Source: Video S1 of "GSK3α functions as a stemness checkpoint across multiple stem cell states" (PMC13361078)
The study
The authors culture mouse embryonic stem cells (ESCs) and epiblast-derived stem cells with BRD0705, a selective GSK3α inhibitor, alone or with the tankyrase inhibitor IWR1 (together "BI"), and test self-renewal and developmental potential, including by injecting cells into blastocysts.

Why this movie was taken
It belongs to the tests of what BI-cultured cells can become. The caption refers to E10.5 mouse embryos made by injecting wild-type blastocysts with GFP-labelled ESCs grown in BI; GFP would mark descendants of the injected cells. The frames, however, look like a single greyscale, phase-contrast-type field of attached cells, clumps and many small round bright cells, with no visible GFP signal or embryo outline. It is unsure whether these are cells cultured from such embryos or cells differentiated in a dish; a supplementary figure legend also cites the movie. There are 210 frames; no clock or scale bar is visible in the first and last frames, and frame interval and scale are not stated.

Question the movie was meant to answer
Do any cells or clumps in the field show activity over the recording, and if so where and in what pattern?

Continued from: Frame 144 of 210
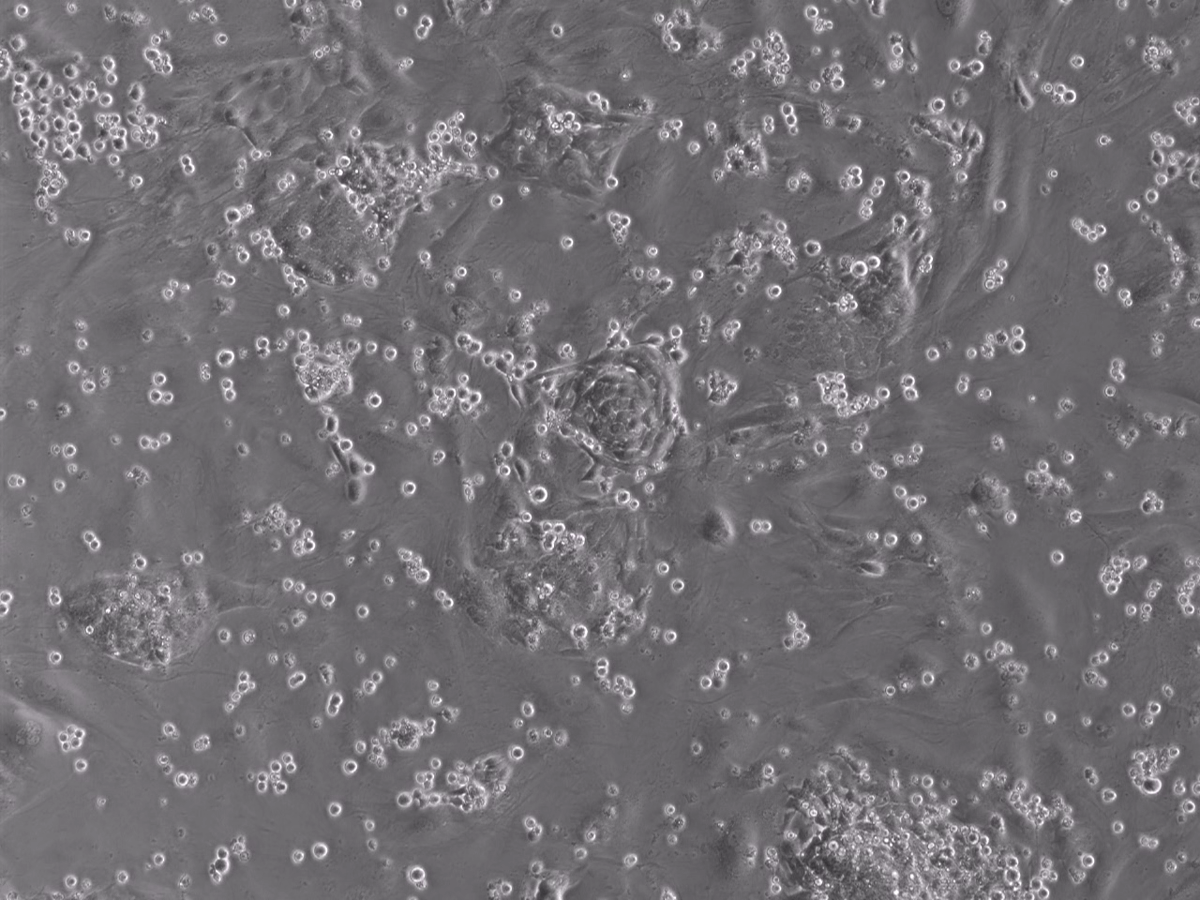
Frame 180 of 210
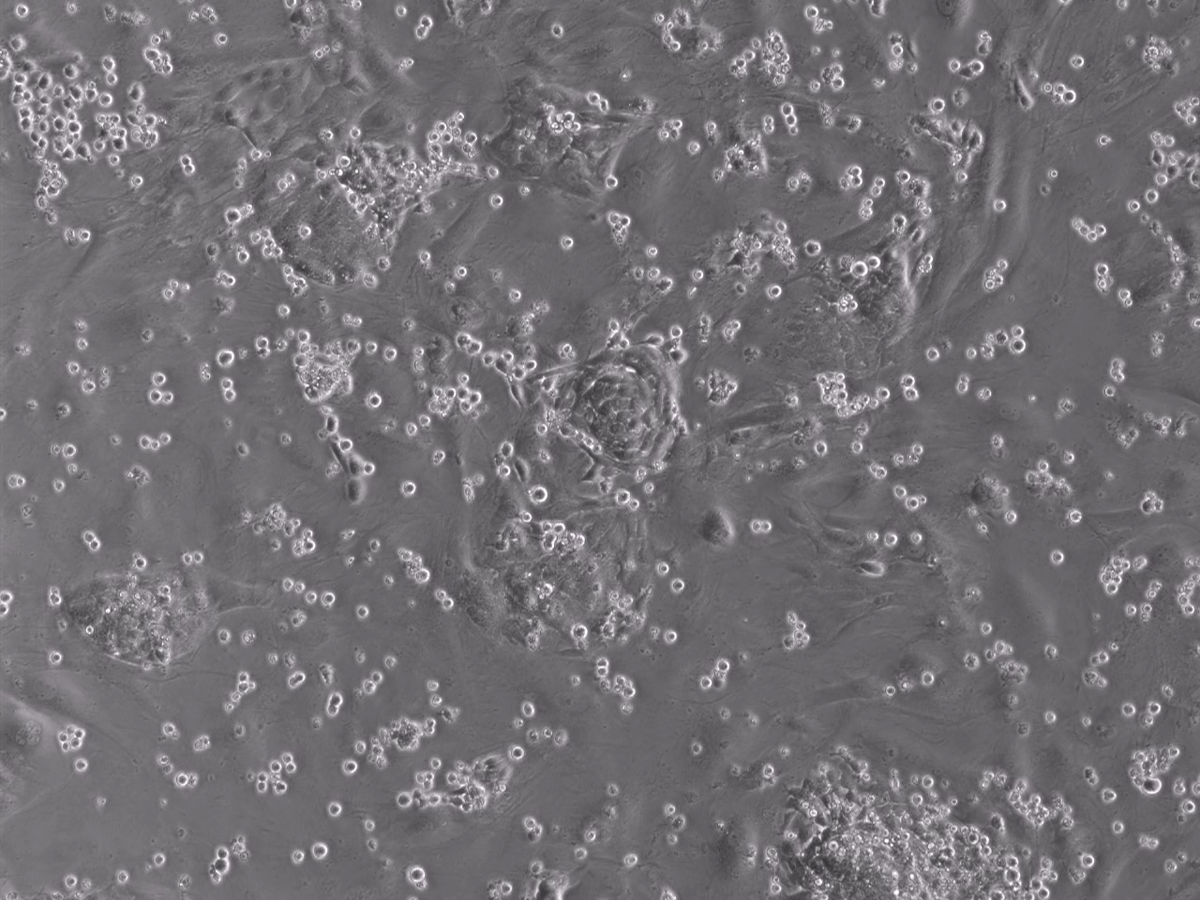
The angular cluster above the nodule is near full contraction at frame 180. Its concave free edge has been pulled inward and the round cell at its lower corner has shifted slightly with it, so the shape here is not just passive tension between anchored corners. Steady non-muscle traction may set the resting curve, but the repeated fast inward step on top of it is active shortening. The cluster also beat at about frame 151, and this beat began at about 177, some 26 frames later.

The nodule is relaxed. It fired once in this interval, at about frame 162, while the cluster was coming back to rest, and had let go well before the present beat. Its stroke again moved mainly the wrapped cells on the side facing the flat patch, so perhaps only that part of the wall is muscle and the rest is carried or non-contractile.

The stroke sizes stay much the same from beat to beat in both groups, which argues that neither is tiring or being damaged over the recording. The cause of the one-sided nodule stroke, such as patchy differentiation or a stiffer anchored side, is not visible.

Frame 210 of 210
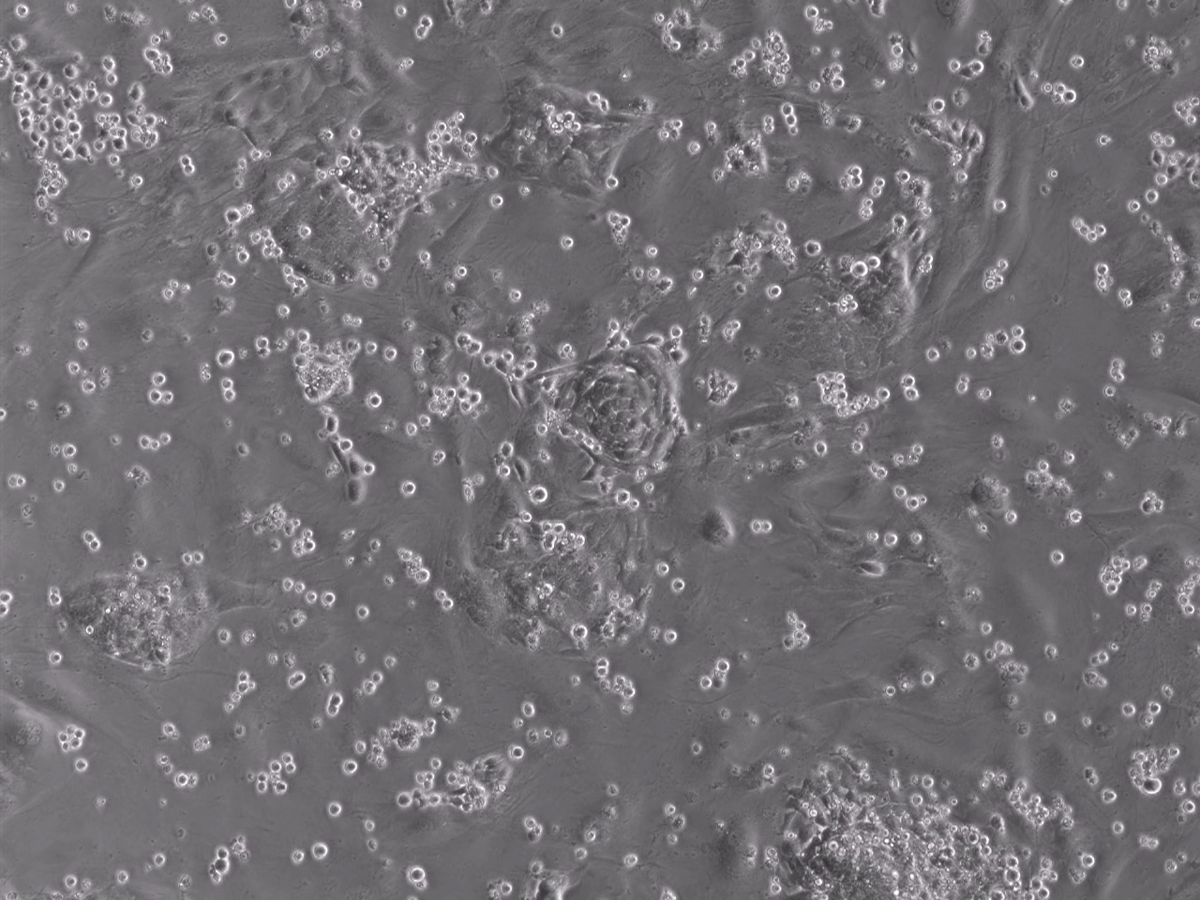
The nodule is part-way through relaxing as the recording ends. Its upper core and the rim facing the flat patch differ from frame 180 because it contracted at about frame 204 and still holds roughly a third to a half of that stroke. It is the fifth such stroke seen, 42 frames after the last. The opposite rim hardly moved, as before.

The angular cluster is already at rest. It released the beat under way at frame 180, then beat again at about frame 197, the ninth time in the recording. This last contraction was among its shortest, about seven frames, and it was nearly over when the nodule started.

Two groups thus contract at different intervals with no fixed order, while the flat patch, the mounds and the stroma show no pulse and no travelling wave. Spontaneous repeated beating makes cardiomyocytes the likeliest cells, and the caption calls them GFP-positive muscle; this view shows neither marker nor GFP. Troponin T staining with GFP in the same cells would test whether the beating muscle descends from the injected BI-cultured ESCs.

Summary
The culture contains two small groups of spontaneously beating cells within a quiet sheet of stroma, mounds and a flat epithelial-looking patch. One is the angular cluster above the nodule, which draws in from all sides. The other is the nodule, in which mainly the wrapped cells on the side facing the flat patch pull inward. Each stroke rises within a few frames and releases more slowly, as expected of calcium-triggered myofibrils followed by calcium re-uptake. The strokes are tiny, less than a tenth of a round cell's width, and fully reversible.

The angular cluster beats nine times, at about frames 9, 28, 54, 74, 101, 128, 151, 177 and 197. Its intervals run from 19 to 27 frames (mean about 24), and it stays drawn in for 7 to 11 frames. The nodule beats five times, at about frames 31, 71, 121, 162 and 204, 40 to 50 frames apart (mean about 43), for 6 to 8 frames each. In frames 1 to 7 it was probably finishing an earlier stroke. At frame 75 both are contracted, at 180 only the cluster, at 144 neither, and at 210 the nodule is relaxing.

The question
Yes. Activity is confined to two sites and is rhythmic but not perfectly regular. The two are independent: either may lead, the lag changes every time, and the cluster beats nearly twice as often. No wave passes between them, and no other mound, the patch or the stroma pulses detectably, although strokes smaller than the image noise would be missed. The kymograph line misses both sites, so its lack of rhythm does not count against beating.

Clock times are unknown. For comparison, cultured wild-type E10.5 mouse cardiomyocytes beat about 59 times a minute [PMC9866089]; if the cluster did so, the recording would last roughly nine seconds. Cardiomyocytes are the likeliest cells. The caption calls them GFP-positive muscle from chimeric embryos, which would mean that BI-cultured ESCs can form working muscle, but these frames show neither GFP nor a muscle marker, and without a comparison culture they cannot isolate an effect of BI.

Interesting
First, the two groups keep separate rhythms about one nodule width apart. In other work, cardiomyocyte clusters brought into contact adopt a shared rhythm and lose it when cut apart [PMC8178324], so these two probably lack an effective electrical bridge. The independence is well supported; the missing coupling is inferred. Calcium imaging with connexin 43 staining, or growing a strand of muscle between them, would test it.

Second, the nodule contracts on one side only. Perhaps just that arc of wall is muscle, or the other side is muscle held by stiffer anchorage. The asymmetry repeats in every beat, but its cause is unknown. Troponin T and GFP staining with optical sectioning, plus calcium imaging, would separate non-muscle from restrained muscle.

Third, the round, phase-bright cells do not beat. Those on or beside the contractile tissue are carried with it and return, while the rest stay put without visible blebbing or division. They could be dead cells, loosely attached survivors or primitive blood cells; a viability dye with CD41, CD45 and Ter119 staining would tell. The irregular change on the kymograph line is not activity either: a blurred body, probably floating above the cells, drifts slowly past a fixed round cell, and similar bodies elsewhere drift the same way.

